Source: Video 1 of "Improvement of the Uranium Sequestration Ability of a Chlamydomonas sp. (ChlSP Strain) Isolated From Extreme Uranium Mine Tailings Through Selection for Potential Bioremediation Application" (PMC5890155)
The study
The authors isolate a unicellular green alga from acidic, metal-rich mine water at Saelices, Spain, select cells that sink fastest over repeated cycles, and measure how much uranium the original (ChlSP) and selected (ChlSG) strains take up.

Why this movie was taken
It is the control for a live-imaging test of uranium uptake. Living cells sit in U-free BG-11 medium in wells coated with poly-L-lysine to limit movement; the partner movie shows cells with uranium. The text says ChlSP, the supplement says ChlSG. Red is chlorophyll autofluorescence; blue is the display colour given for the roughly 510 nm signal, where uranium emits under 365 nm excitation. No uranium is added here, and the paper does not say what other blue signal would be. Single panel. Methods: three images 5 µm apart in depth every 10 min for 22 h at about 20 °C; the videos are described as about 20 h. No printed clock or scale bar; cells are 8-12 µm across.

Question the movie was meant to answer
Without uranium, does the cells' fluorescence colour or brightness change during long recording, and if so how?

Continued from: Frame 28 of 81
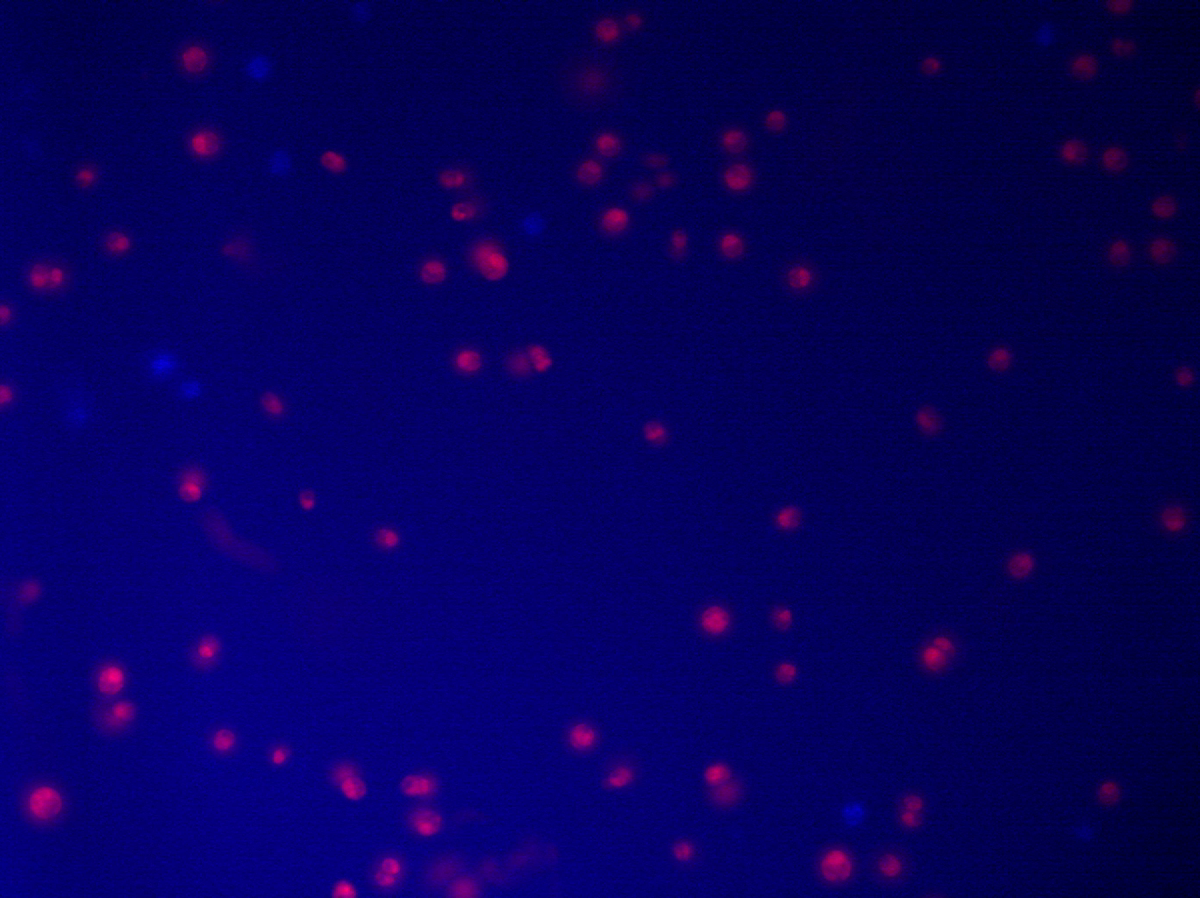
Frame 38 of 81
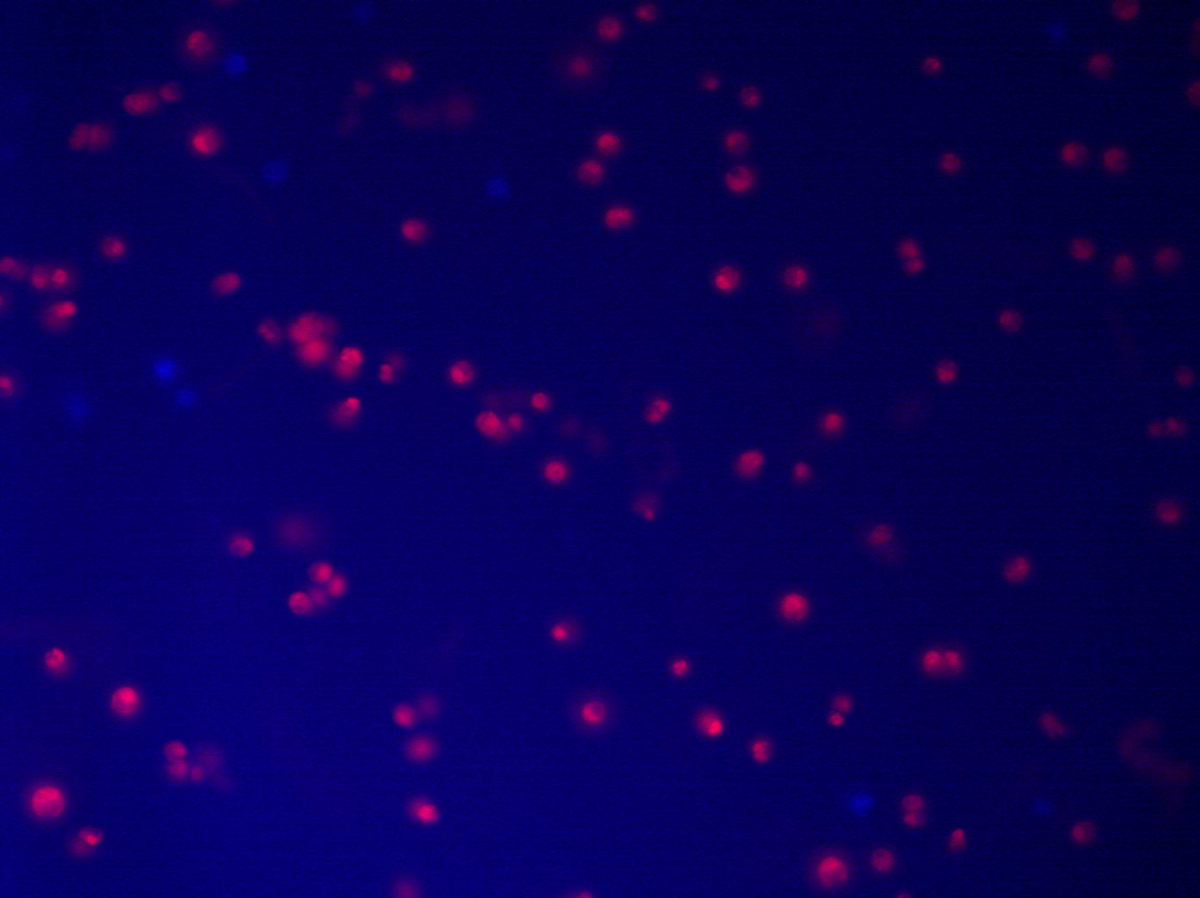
The motile algae are still fully active and now gather in short-lived groups: a row of pigmented bodies forms at lower left and is gone by the next time point, then a tight clump appears at left-centre with four bodies below it. Growth or division would not assemble and disperse groups that fast, so encounters between swimmers are likely. If depth images are merged, some bodies may be one moving cell recorded more than once, so the crowding need not mean more cells. A hooked chlorophyll track at lower right fits swimming.

Anchorage is not permanent. What appears to be the bright cell right of centre holds its place through frame 35, then moves over two diameters, so my anchored and motile groups probably exchange members. The two-lobed cell at the bottom edge, possibly dividing earlier, is gone by frame 34, so any daughters cannot be followed. The doublet at right now shows two lobes side by side, mostly from gradual turning.

Pigmented cells touch the left 510 nm bodies and leave without visibly gaining that signal. Two other 510 nm bodies creep along, probably jostled. Settled cells keep their chlorophyll; the haze brightens, then dims.

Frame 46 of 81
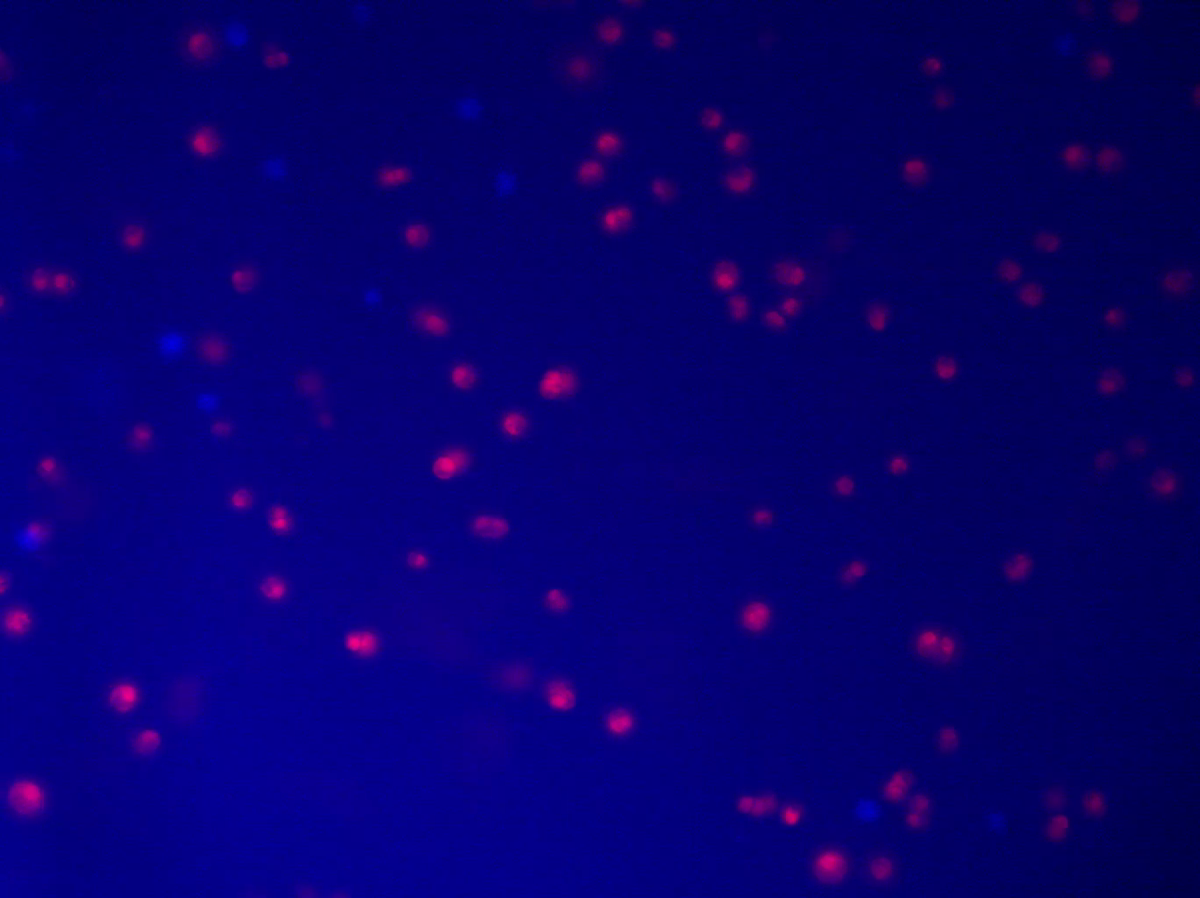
The motile algae are still swapping places, and their traffic now seems to bring more chlorophyll-free bodies into view. The clump at left-centre is gone by frame 41, the group of four below it breaks up by 42, and a crowd near the top in 45 is gone by 46, so these gatherings remain transient.

About three extra 510 nm bodies now accompany the long-standing ones. One appears at upper centre by frame 41 and wanders; the others appear in 46, one against a pigmented cell at the left edge. No pigmented cell held that edge site in 45, so pushing or settling into focus is likelier than bleaching in place. The blurred emitter at left fades meanwhile and might be the same body, moved and refocused.

The bright cell right of centre creeps about one and a half diameters over several time points, fitting slow gliding or passive displacement. Settled cells keep their chlorophyll without a distinct 510 nm gain, while the haze fluctuates as before.

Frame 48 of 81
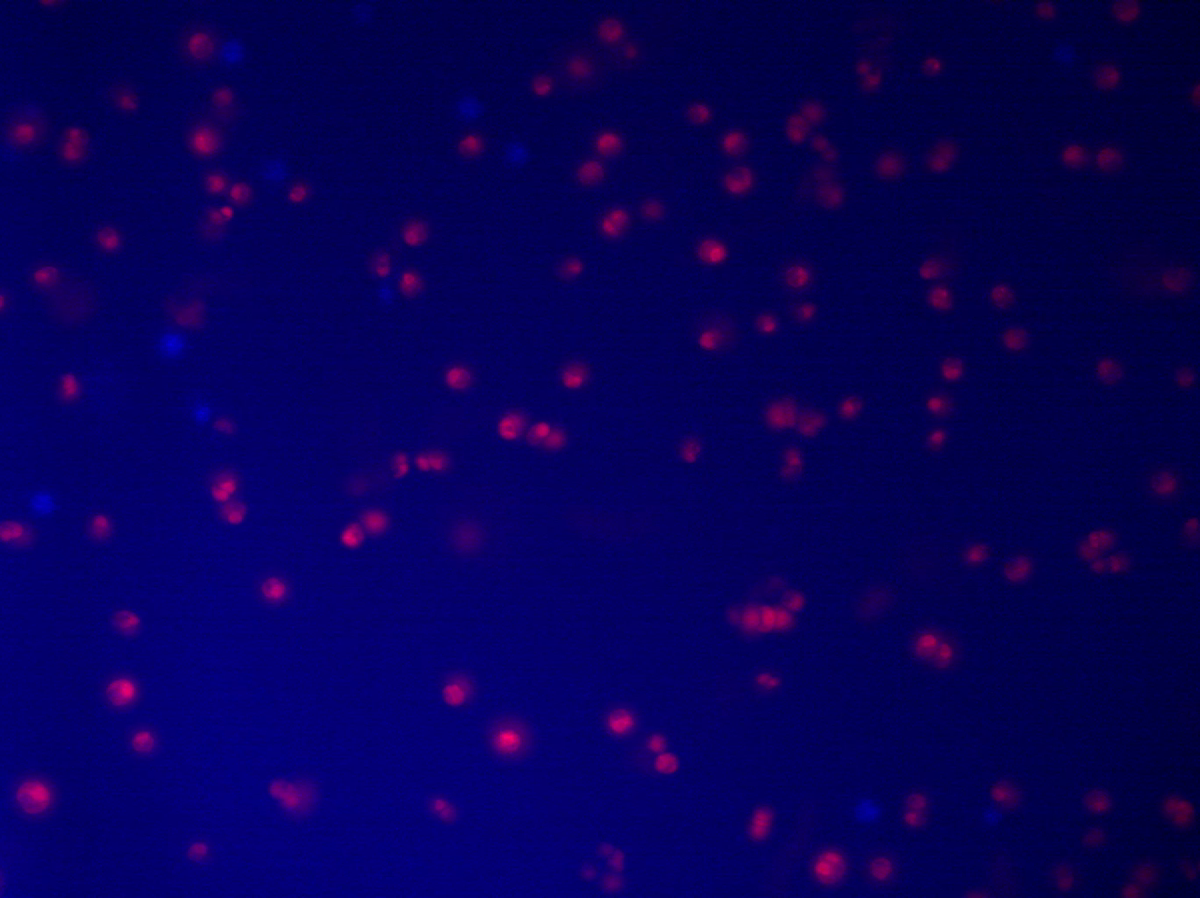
The motile algae reshuffle again, and chlorophyll-bearing bodies in the imaged layer rise from about 90 to about 125 in one time step, especially at upper left and along the right. They appear far from likely parents, so arrivals from other depths are likelier than growth; repeat recording of moving cells across merged depths could inflate the number.

Where one bright cell sat right of centre, there is now a row of about four overlapping bodies. *Chlamydomonas* is known to divide by multiple fission, but daughters would usually sit compactly inside the mother wall, so swimmers meeting a settled cell or repeated images seem likelier. Small bodies at the bottom and a lobed cluster at right could be daughters, yet no parent occupied either site in frame 46.

The left-edge 510 nm body moves about one and a half diameters and no longer overlaps a pigmented cell, supporting contact rather than bleaching. Another, at upper centre, also shifts, probably jostled. Settled cells keep their chlorophyll without a distinct 510 nm gain as the haze dims.

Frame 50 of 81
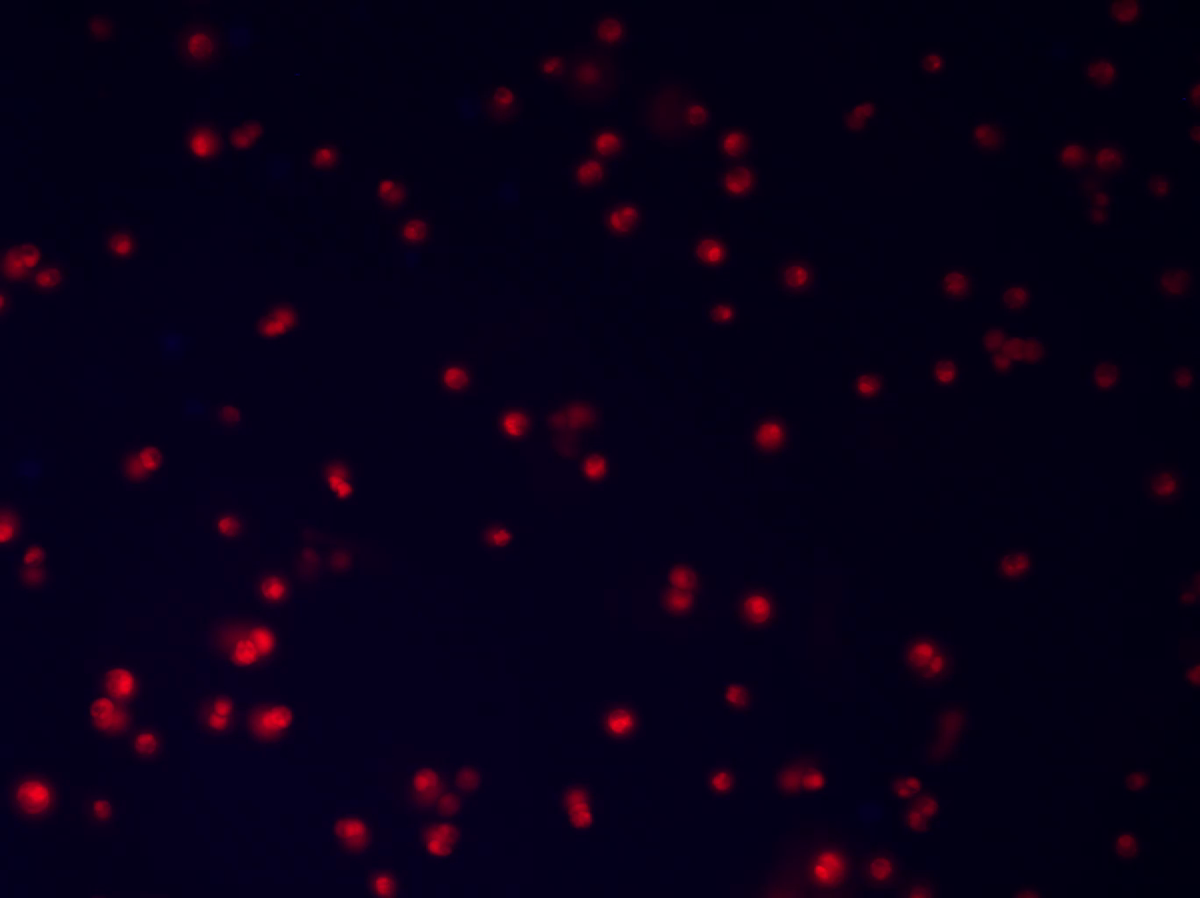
The algae keep their chlorophyll while the 510 nm signal collapses nearly everywhere, in medium and chlorophyll-free bodies alike. Several of those bodies remain faintly in place, so they have not all left or lost their emitter independently. A simultaneous loss this wide is better explained by altered excitation, exposure or display scaling in that channel than by cell physiology. It also means this frame cannot test whether cells are gaining weak 510 nm emission; their less pink look is mostly lost haze.

Right of centre, the row of overlapping bodies is now one bright cell, with a doublet a few diameters away. That weakens multiple fission and favours swimmers meeting a settled cell, or repeated recording. The lobed clusters at right and bottom have also dispersed, while doublets crowd the lower left, many pairing a sharp with a blurred lobe, as cells at different depths or one moving cell would. A short smear at lower right fits continued swimming. Settled cells hold their places.

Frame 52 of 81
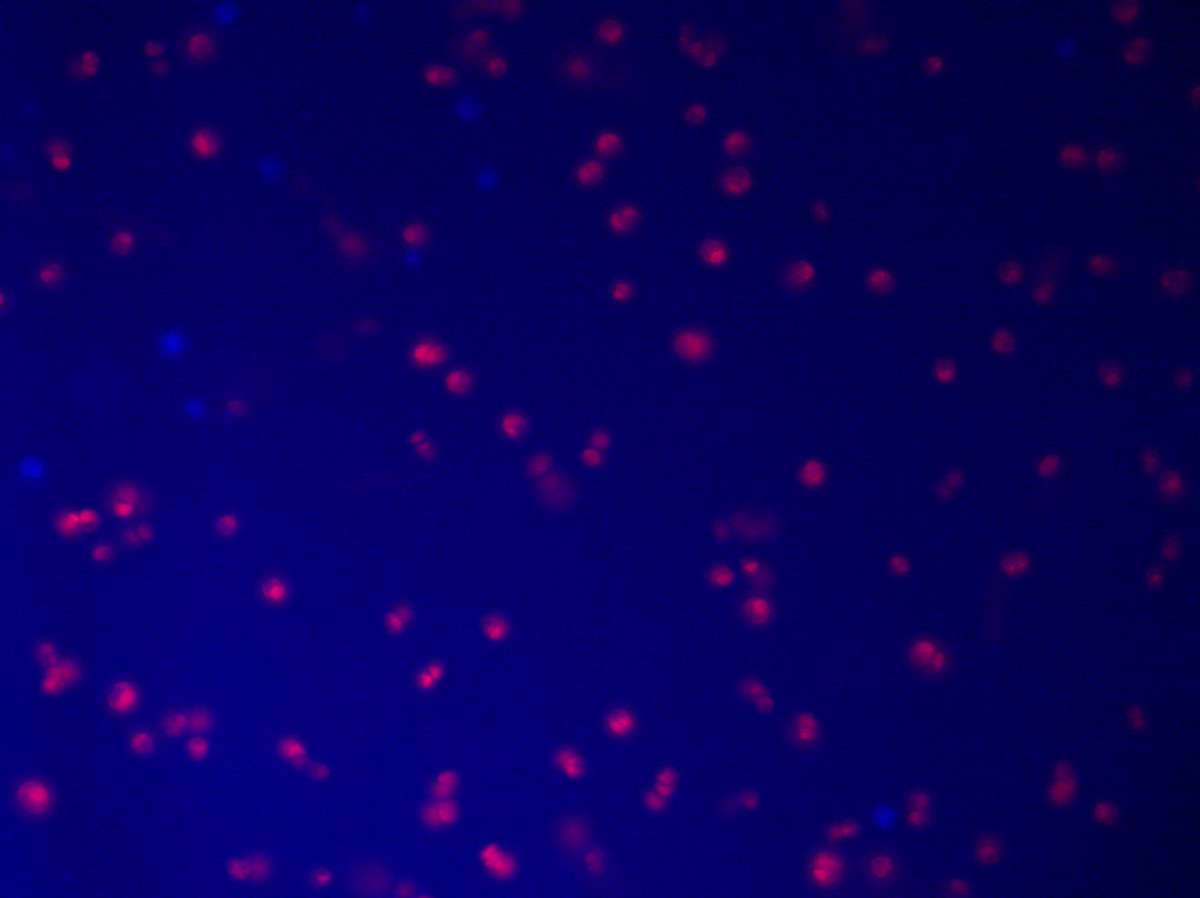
The algae's 510 nm signal returns as abruptly as it vanished, in medium and chlorophyll-free bodies together. Several of those bodies reappear exactly where they were faintly visible before, so they kept their emitter through the dark spell. That strengthens the case for a change in excitation, exposure or display scaling, not a change in physiology. Frame 51 looks like a repeat of 50, so the low signal may represent only one real time point. The pinker look of the cells comes with the restored haze; none shows a distinct 510 nm gain.

Motile cells meanwhile reshuffle completely. The lower-left doublets and the cluster at right disperse, and a new group gathers at left, above them. Faint chlorophyll tracks at upper left and lower right fit continued swimming. Two or three 510 nm bodies shift by up to about a diameter, probably jostled. Settled cells hold their places and chlorophyll, and no division can be traced.

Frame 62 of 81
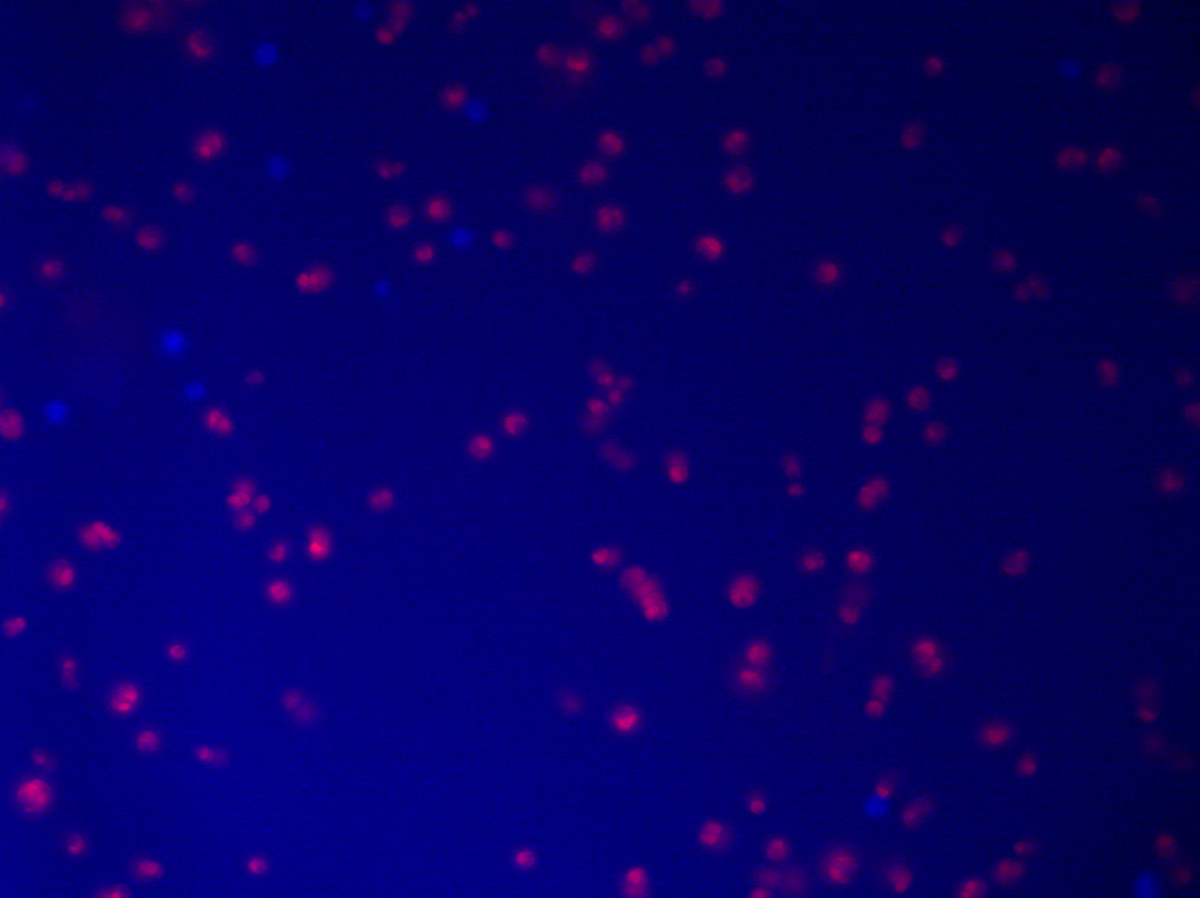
The algae remain a mixed population: motile cells keep exchanging places while an anchored minority holds position, and pigmented bodies in the imaged layer reach about 135, the most so far, though a moving cell may be counted twice. A bright cell right of centre, present at frame 52, is gone by 54 with no 510 nm body in its place, so it probably left rather than bleached. By the current frame, small clusters have formed at left and in the centre, with a lobed row just below the centre. None arises from a traceable single parent, so encounters or merged depths still explain them better than division. One settled cell at lower left does change internally: its cup-shaped chloroplast becomes two bright lobes by frame 60, from partitioning or turning.

Chlorophyll-free bodies move independently. The one near the left edge stays put through frame 60, then jumps about two diameters, while another at upper centre creeps one way and then reverses. Separate steps in different directions favour jostling by motile cells over bulk flow. At the left edge, a pigmented cell meets a faint emitter already there, so its mixed signal is probably overlap. Settled cells keep their chlorophyll without a distinct 510 nm gain; the haze fluctuates.

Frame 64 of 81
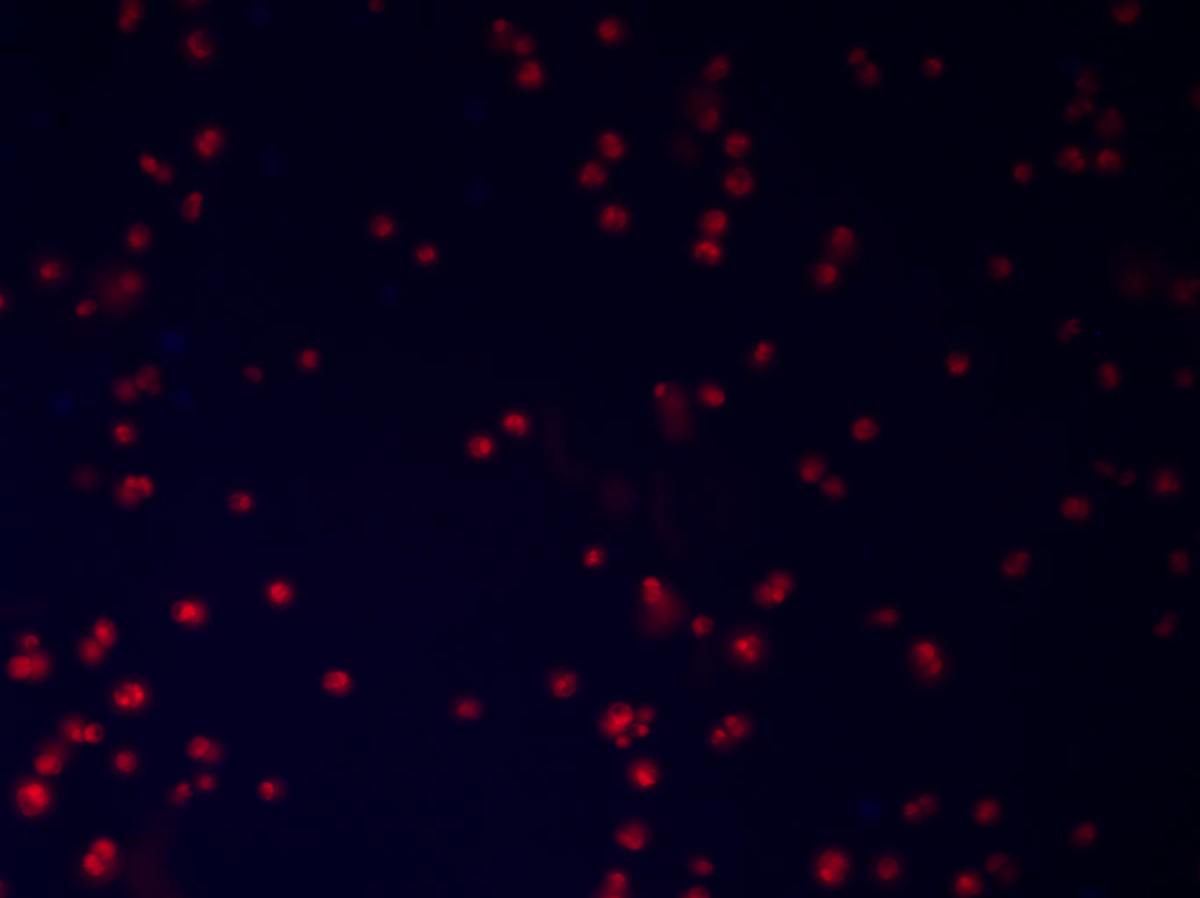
The algae keep their chlorophyll through a second collapse of the 510 nm signal, which again dims medium and chlorophyll-free bodies together. Several of those bodies persist faintly in place, and settled cells still fluoresce strongly from chlorophyll, so this recurrence favours a change confined to the 510 nm channel over altered physiology. The cells' loss of pink is mostly lost haze, and weak 510 nm emission again cannot be judged.

The motile pool remains active: long, faint chlorophyll tracks near the centre and at the lower left fit swimming, while cells gather at the lower left. Two chlorophyll-free bodies at upper left and upper centre appear to have moved over a diameter, probably stirred by swimmers.

The left cluster has given way to one cell, while a single cell below centre now has several small bodies against it. Daughters are possible there, but the first cluster's dispersal favours visiting cells or repeated recording across depths.

